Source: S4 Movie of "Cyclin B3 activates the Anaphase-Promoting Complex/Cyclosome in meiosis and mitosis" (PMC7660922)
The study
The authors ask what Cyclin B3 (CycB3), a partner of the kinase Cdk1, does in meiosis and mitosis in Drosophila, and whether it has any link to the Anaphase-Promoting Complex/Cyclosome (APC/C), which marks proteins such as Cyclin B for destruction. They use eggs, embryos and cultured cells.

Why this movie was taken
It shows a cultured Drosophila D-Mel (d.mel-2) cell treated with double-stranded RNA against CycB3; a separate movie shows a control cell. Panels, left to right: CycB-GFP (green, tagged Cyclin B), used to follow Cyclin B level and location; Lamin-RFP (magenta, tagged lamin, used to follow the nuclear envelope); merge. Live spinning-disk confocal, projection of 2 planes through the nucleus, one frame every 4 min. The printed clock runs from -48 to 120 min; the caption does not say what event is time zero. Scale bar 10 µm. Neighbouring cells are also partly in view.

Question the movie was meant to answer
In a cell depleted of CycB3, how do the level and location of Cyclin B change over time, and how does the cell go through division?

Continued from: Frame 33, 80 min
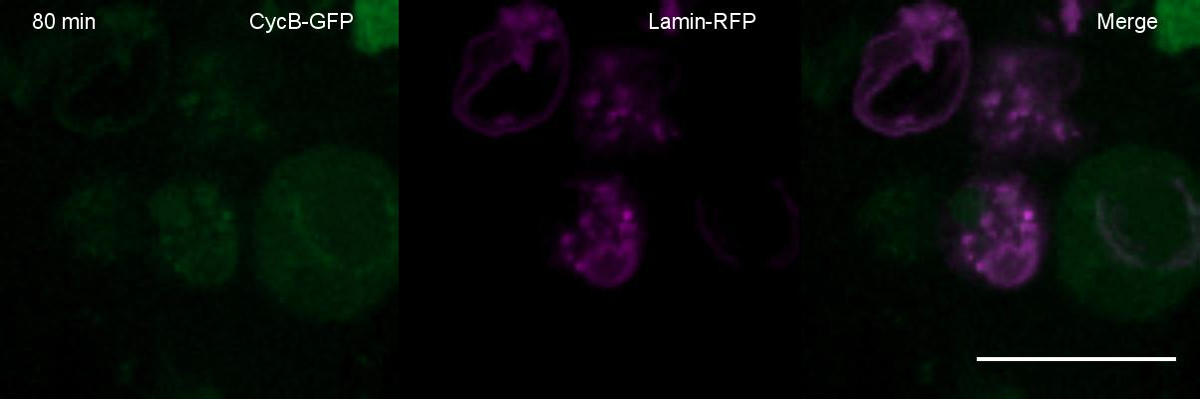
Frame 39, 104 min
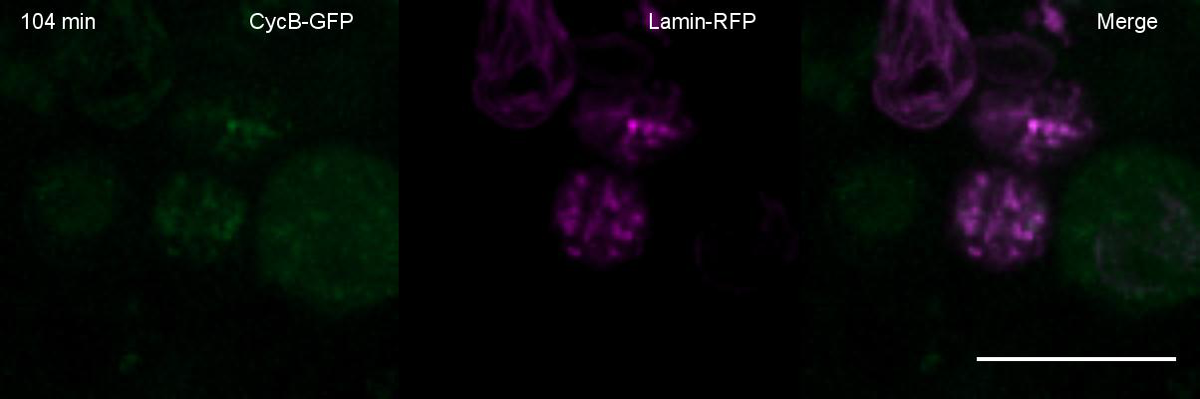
Both daughters appear to be in early interphase, with Cyclin B still low and each having rebuilt at least part of a nuclear lamina. The upper daughter's nucleus, which I suspected was out of focus, comes into view at 88-92 min: Lamin-RFP forms a closed rim about 3 µm across with an internal fold, on the side away from the division plane. From 96 min a hazy lamin patch without a sharp rim remains in that place, so the nucleus has probably drifted partly out of the two planes.

Much lamin stays outside the nuclei. The lower daughter's rim is lost from view after 88 min, leaving coarse clumps through a round cell, while the upper daughter keeps a bright cluster beside its nucleus. The matched control's daughters keep the same coarse lamin clumps beside closed rims, whereas a control cell with a different tagged lamin shows none. The clumps are therefore probably an effect of this Lamin-RFP, perhaps its excess, not of CycB3 loss.

The remaining CycB-GFP specks track these clumps closely, and lamin-rich rims in the upper daughter and a neighbour show the same faint ghost, so nearly all of this signal is bleed-through. Cyclin B shows no clear reaccumulation, consistent with APC/C activity persisting into G1 or with synthesis not yet resuming.

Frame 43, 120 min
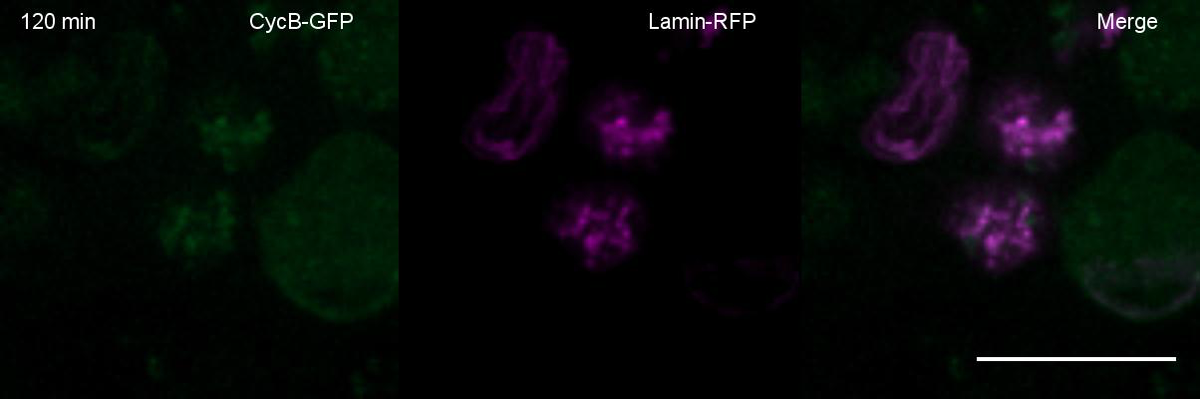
The daughters stay in a low-Cyclin B state to the end of the movie, probably G1, with nuclear rebuilding still incomplete or poorly sampled. CycB-GFP remains confined to faint specks, while the large neighbour keeps its cytoplasmic pool, so Cyclin B has not visibly reaccumulated. Most specks are still bleed-through from lamin, but a few are not: from 108 min two foci about 1 µm apart persist at the edge of the lower daughter with little lamin on them. Autofluorescent vesicles or a little tagged Cyclin B on centrosomes could explain them; nothing here distinguishes these.

In the upper daughter, the hazy Lamin-RFP patch stays where its closed rim was seen at 88-92 min, so that is probably its nucleus, out of focus. A dark compartment on the other side of the clumps at 112-116 min is only partly bordered by lamin and is less likely to be nuclear. The lower daughter's clumps become a smaller, irregular cluster, which may reflect lamina remodelling, focal drift or poor health.

Overall, this cell destroyed Cyclin B and divided after CycB3 RNAi, so exit was not blocked, assuming depletion worked. Its roughly 44 min from envelope breakdown to spindle Cyclin B loss is about twice that of the matched control, which fits a delay, but single cells cannot establish one.

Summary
Cyclin B activates Cdk1 to drive mitotic entry, and its destruction lets the cell exit. Here Cyclin B was already modestly enriched in the nucleus at -48 min; enrichment rose from about 2 to 2.5 times the cytoplasm between -20 and -16 min and peaked near -8 min, most likely by import. Meanwhile the cell rounded up, and its lamina folded around presumed centrosomes, with two opposing lamina masses by -8 min. From about 0 min nuclear Cyclin B and lamin both escaped gradually, so the envelope had become permeable. The lamina broke into beads by 8 min and had largely dispersed by 24 min.

Cyclin B marked a bipolar spindle from 28 to 40 min, with foci that are probably kinetochores. At 44 min it had dropped abruptly from the spindle, leaving a few faint streaks, and by 48 min a furrow was dividing the cell; anaphase itself was not resolved. The daughters had separated by 52 min, and their cytoplasmic Cyclin B faded to faint specks by 80 min, consistent with continued APC/C-driven destruction. It stayed low to 120 min, and most late specks are lamin signal leaking into the Cyclin B channel. Small lamin rims formed in both daughters.

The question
After CycB3 RNAi, this cell kept Cyclin B through prometaphase, lost it from the spindle at 40-44 min, cleared the cytoplasm more slowly, and divided in two. CycB3 depletion therefore did not block Cyclin B loss or division here, if depletion was effective. In the matched control movie the central Cyclin B vanished at 16-20 min and the furrow appeared at 24 min, so this cell held Cyclin B about twice as long. Once loss began, both cells' cytoplasmic Cyclin B halved in roughly 10 min. The difference is thus in when destruction starts, as expected if CycB3 helps activate the APC/C, not in how fast it then runs.

The movie answers partly. Another control cell, with different markers, reached anaphase only at about 50 min, so normal timing varies and one pair of cells cannot prove a delay. Two other CycB3-depleted cells from the same study stayed in mitosis for over 2 h and exited abnormally, so this is a mild case. Without a chromosome marker here, the quality of segregation is unknown.

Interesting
1. Cyclin B left the spindle abruptly while the cytoplasmic pool had barely dropped, and the control did the same, so this order does not depend on CycB3. Destruction may start at the spindle, as in fly embryos, or Cyclin B may be released there. In S2 cells the centrosomal pool resists longest (PMC6706241); it is faintly visible in the control but not here. I am confident of the two phases, less of the mechanism. Photoconvertible Cyclin B with proteasome inhibition would separate loss from release.

2. Before envelope breakdown, bright Cyclin B foci sat in a deepening nuclear notch, later replaced by two opposing lamina masses. Centrosomal microtubules may deform the envelope and prepare its opening; in S2 cells the nuclear membrane folds at polar openings, probably under astral microtubules (PMC6003134). I am moderately confident; tagged lamin may exaggerate folding. Centrosome and tubulin markers, with acute microtubule depolymerization or dynein depletion, would test this.

3. Much lamin stayed in coarse clumps to 120 min, over 70 min after furrowing, beside small closed rims. The matched control shows the same clumps, while a control cell with Lamin-GFP does not, so the Lamin-RFP reporter is the likely cause and a CycB3 effect unlikely. I am moderately confident. Endogenous lamin staining, DNA and a nuclear import reporter in control and depleted cells would decide.

